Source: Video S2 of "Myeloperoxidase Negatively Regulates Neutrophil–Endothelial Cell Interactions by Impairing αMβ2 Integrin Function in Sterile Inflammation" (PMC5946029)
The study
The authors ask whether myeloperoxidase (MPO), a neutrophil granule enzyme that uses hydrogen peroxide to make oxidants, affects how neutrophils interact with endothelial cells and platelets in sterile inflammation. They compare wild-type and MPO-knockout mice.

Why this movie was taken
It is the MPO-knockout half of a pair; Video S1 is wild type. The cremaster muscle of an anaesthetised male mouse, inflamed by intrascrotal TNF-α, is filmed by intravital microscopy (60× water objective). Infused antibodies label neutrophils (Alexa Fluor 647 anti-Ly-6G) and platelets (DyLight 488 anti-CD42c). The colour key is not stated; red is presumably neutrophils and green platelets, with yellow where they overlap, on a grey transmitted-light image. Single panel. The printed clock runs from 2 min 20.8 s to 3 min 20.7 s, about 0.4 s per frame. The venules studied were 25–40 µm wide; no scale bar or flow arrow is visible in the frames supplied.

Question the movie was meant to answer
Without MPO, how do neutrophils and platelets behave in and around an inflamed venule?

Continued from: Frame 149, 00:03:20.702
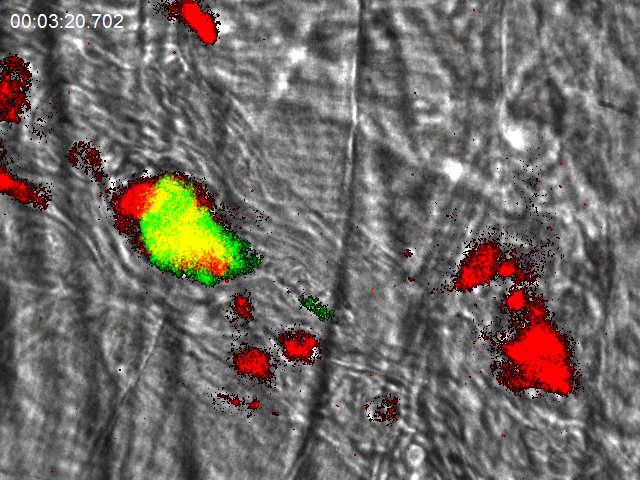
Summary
TNF-α-activated endothelium captures neutrophils, and platelets adhere to some of them. Flow drag then tests those bonds.

At 2:20.8 a large platelet–neutrophil aggregate sits in the venule, with other neutrophils nearby. A smaller mixed group breaks up by 2:26.1: one part rolls downstream and out of view by about 2:27, leaving separate rounded neutrophils and a sparse platelet patch.

The large aggregate stays nearly still until about 2:51, then slides downstream by about half its length by 3:20.7. It is fastest from 2:55 to 3:00, near 45 µm per minute if a neutrophil is 8 µm wide, and slowest at the end. Muscle landmarks and the distant neutrophil cluster stay put, so this is real displacement. The aggregate coheres but is not firmly anchored, and its neutrophils shift relative to its platelets as it moves. The platelet patch ahead travels with it.

One neutrophil leaves its group in steps: it pauses around 2:34–2:38, moves at 30–50 µm per minute until 2:55, slows to crawling pace until 3:09, then speeds up again. Its nearest neighbour moves about half a cell width; the lowest stays put. The upper one keeps its place but loses most of its Ly-6G signal after about 2:55. Platelets probably break from the aggregate's tip at about 3:09.5 and lodge just downstream.

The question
The movie answers it partly. If these are MPO-knockout cells, neutrophils without MPO still accumulate in and around an inflamed venule, and platelets stay associated with some of them for a minute. Adhesion varies: the distant cluster hardly moves, one neutrophil creeps away, and the large aggregate slides as a unit. Platelet association is uneven: CD42c overlaps about a quarter of the Ly-6G-positive area throughout, nearly all of it in the aggregate, and total CD42c does not grow.

The wild-type field (Video S1) looks different. Nearly every neutrophil carries CD42c, overlap rises from about 60% to 75% of the Ly-6G area over a minute, CD42c area grows by about 40%, and its largest mass shifts only a few micrometres. This suggests less platelet accumulation and a weaker hold in the knockout field. It is one venule of each genotype, at different recording times, with different label brightness and unmeasured flow, so the difference cannot be assigned to MPO. In IL-1β-inflamed cremaster, other workers found fewer, slower-rolling and more adhesive neutrophils without MPO (PMC8093447), so the sliding seen here should not be generalised. MPO is not essential for these contacts. Extravasation is not resolved.

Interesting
1. The aggregate slides while remaining coherent, suggesting that its internal bonds outlast those to the endothelium. Its lumen-facing neutrophil signal disappears while neutrophil signal appears inside its lower edge, so it may turn as it slips. I am confident of the movement, but not its cause. Tracking against muscle landmarks, with flow measurement and Mac-1 or E-selectin blockade in both genotypes, would test this.

2. As the aggregate advances, a dim Ly-6G-positive body stays behind at its trailing side, joined by a thin strand at 3:20.7. It could be a stretched neutrophil tail, a membrane tether or a separate cell uncovered by the departing mass. I am moderately sure that it stays behind, but unsure what it is. Fast confocal stacks with a membrane label would distinguish these.

3. The sparse platelet patch keeps a roughly similar distance ahead of the aggregate from 2:36.2 to 3:20.7, and often lies on the edge of a rounded, unlabelled body. That body may be a leukocyte carrying the platelets, or the two groups may be tethered or simply move at similar speeds. Confidence is low, because platelets joined the patch at about 3:10. A general leukocyte label and GPIbα or P-selectin blockade could test this.

4. More neutrophils edge into view from upstream during the minute, and the upper rounded cell fades while its neighbours do not. Fading could be a depth change or passage into the wall; an endothelial label would decide.

